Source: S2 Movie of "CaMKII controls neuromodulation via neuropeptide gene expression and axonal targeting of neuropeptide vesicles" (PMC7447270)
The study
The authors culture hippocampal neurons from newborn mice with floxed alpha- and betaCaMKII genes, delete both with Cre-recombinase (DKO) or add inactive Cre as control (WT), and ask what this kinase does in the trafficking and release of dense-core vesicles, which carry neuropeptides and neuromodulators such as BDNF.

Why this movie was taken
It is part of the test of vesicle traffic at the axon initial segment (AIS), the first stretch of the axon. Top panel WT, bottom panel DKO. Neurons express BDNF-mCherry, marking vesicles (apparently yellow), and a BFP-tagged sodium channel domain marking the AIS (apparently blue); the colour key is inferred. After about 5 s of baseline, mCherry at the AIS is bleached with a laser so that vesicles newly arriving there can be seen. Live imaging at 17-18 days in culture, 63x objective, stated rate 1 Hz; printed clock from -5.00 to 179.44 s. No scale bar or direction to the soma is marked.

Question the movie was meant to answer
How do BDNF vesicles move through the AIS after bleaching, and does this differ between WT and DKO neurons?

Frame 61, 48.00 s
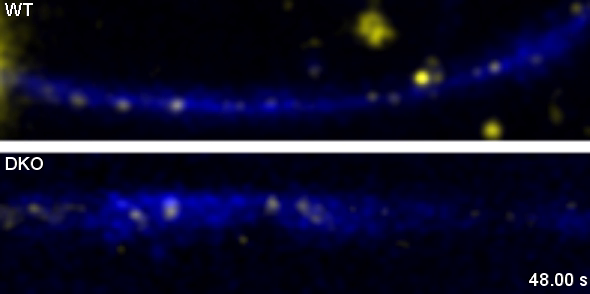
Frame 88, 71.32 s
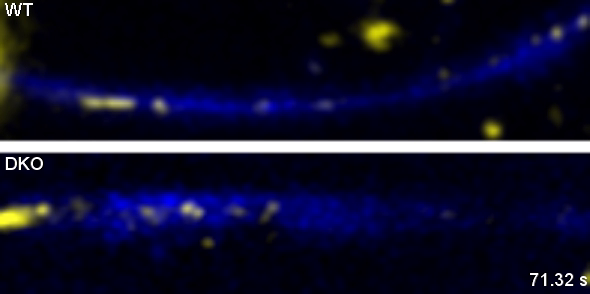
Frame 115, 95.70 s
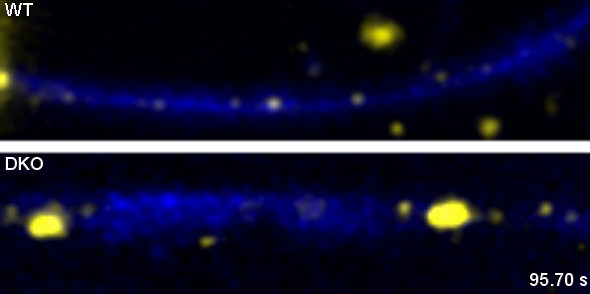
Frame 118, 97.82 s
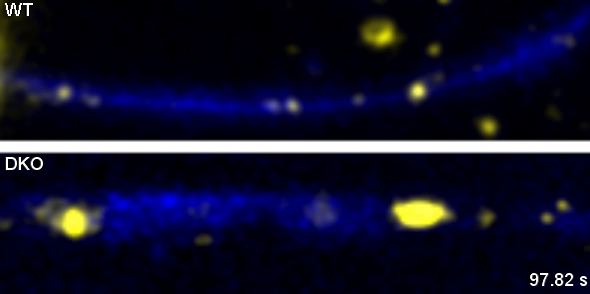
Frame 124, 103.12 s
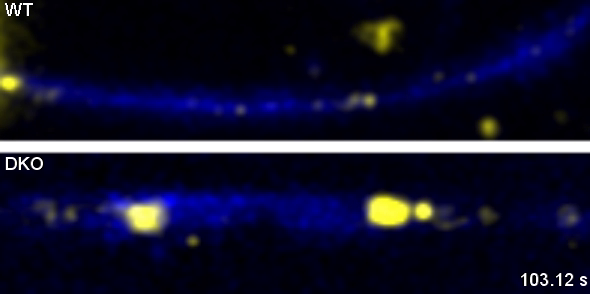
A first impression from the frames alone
Large DKO cargo repeatedly slows or stalls in one short zone of the initial segment. Seen: pale BDNF clusters linger in this zone at about 47-68 s and again at 94-100 s. The large body from the opposite end slows to a creep just beyond it at about 103-116 s. The other large body slows just past it at about 120-125 s. The later tapered body stalls in it for about 13 s (about 151-164 s) and reverses there. The notes treat these as separate pauses, but they cluster in space. Away from this zone the same bodies run several times faster. Known: in other work, myosin-V and actin-rich spots can arrest kinesin-driven cargo in this segment. Inference: a fixed local feature, such as an actin patch, a narrowing, a microtubule discontinuity or a parked organelle, may act on cargo in both directions. The zone is broad, and the mutual encounter of the two bodies confounds the 103-125 s slowing.

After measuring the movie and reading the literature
Cargo pauses there, but no proven stall zone
In one axon lacking the kinase, all three large packages tracked (perhaps only two, one of them returning) slowed or stopped in the same broad stretch, but at different spots, and pauses also occurred along the rest of that axon and in the normal one, so a fixed stall zone is not shown.

The tests that the claim most needs cannot be run: pause maps from more DKO initial segments and a cytoskeletal label. Those that can be run do not support a fixed zone, with little power.

The claim has two parts: cargo stops in the distal half of this DKO initial segment, and a fixed feature causes it. Four of five listed events are real slowing or stopping. A pale cluster rests at x=301 for about 23 s; body B, from the right, falls from about 20 px/s to a creep between x=401 and 352; body A, from the left, slows at 368-377; body C stops at 304-316 for about 15 s and reverses. The fifth, the 94-100 s cloud, is drifting. Large bodies are slow in 57-73% of samples at x=300-400 and at most 18% in any other bin. So 3 of 3 tracked large bodies slowed there, but C emerges from the mass B merged into and may be B returning.

A common place is not shown. The stops spread over about 100 px. A and B cross x=280-350 at about 17-20 px/s, including the place where C stops; A slows as much at x~215. Rotating each body's speed sequence gives p=0.11-0.90. Curated small-cargo pauses: 3 of 15 in the zone, p=0.42. A planted hotspot was detected.

Some measurements lean the other way. A-B dwell profiles correlate (p=0.04 of 24 shifts). The fixed-zone test on four large-body episodes gives p=0.026, lost when the window is searched. Small cargo tracked before 88 s is slowest at x=260-320 (slow fraction 0.54), where two tracks stop, perhaps one event, and one passes. But x=200-260 is similar (0.49), and x=320-380, inside the zone, is the fastest stretch. A small site near x~300 is thus not excluded; the broad zone is not supported.

Pausing is not special to DKO: the WT panel has 23 pauses without clustering once a static band is removed, and S3 shows parked sites in both genotypes. Meeting of A and B does not explain the start of B's slowing, with A 150-300 px away.

The paper plots AIS stalls in Fig 4B and unchanged pause time in S5E, not by position. The nearest opened work is PMC7873188 (pauses repeated at worm microtubule ends); PMC5581344 shows forced myosin-V anchoring at AIS actin patches.

Best reading (inference): ordinary stop-and-go transport grouped after the fact. The cause is untested.

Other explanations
(a) Fixed local feature acting on cargo (actin patch, microtubule ends, parked organelle): about 18%. For: large-body slow fraction in the zone; two stops near x~301-311 and slow small cargo at x=260-320. Against: A and B run over that site; A slows equally at x~215; rotation tests not significant. (b) Mutual obstruction of A and B: about 6%, for the end of B's creep and A's slowing after crossing only. B had slowed with A still about 300-150 px away (99-108 s), gap 73 px at 115 s. Cannot explain 47-70 or 150-165 s. (c) Narrowing: about 3%. The mCherry band is 14-18 px wide at x=280-400 and 12 px at 440-520; this shows where cargo runs, not the membrane. (d) Artefact: about 3%. Repeats removed; clipping at 254 affects size more than position; no drift seen by eye, not measured.

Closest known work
Nearest: PMC7873188 (opened at passages): C. elegans synaptic vesicle precursors pause repeatedly at the same axonal positions, taken as microtubule ends, in both directions, while most pass. Same: repeated pausing at a site with passage. Differs: cargo, organism, and it required at least 10 passes and 5 pauses per site. PMC5581344 (opened at passages): forced myosin-V recruitment stalls Rab3 vesicles and peroxisomes in the proximal axon, Rab3 on actin patches. Same compartment; differs: artificial recruitment, anchoring over minutes without return to the soma, against 10-23 s pauses with passage or reversal here. PMC7447270 (source, opened): same experiment, pauses per cell, not by position. PMC10645962 (opened at passages): jams at cytoskeletal intersections, other cells. PMC6669925 and PMC7105375: abstract opening only (dendritic actin patches and lysosomes; actomyosin and axon diameter). What is left as new: only a position map of pauses for one DKO axon, without significant clustering.

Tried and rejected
Withdrawn: an earlier draft said WT pauses were more clustered than DKO ones (scan p=0.015-0.18, n=29). Removing a static band at x=255-285 leaves 23 pauses without clustering (p=0.20-0.55; 14 bright ones p=0.59-1.0). The pause detector also fires on slow large bodies; those hits were removed before testing DKO. First S3 kymograph traced the border and was discarded, redone in a check. Automatic small-cargo tracking breaks many tracks (54 of at least 6 points), so pass counts are minimum numbers. Lag correlations show fast right-to-left passage at x=320-360 (r=0.65) but are weak at 280-320 (0.19-0.23), so they say nothing there. Speeds stay in px/s; the movie has no scale bar. Not possible here: pause mapping in further DKO AIS recordings, or cytoskeletal labels.

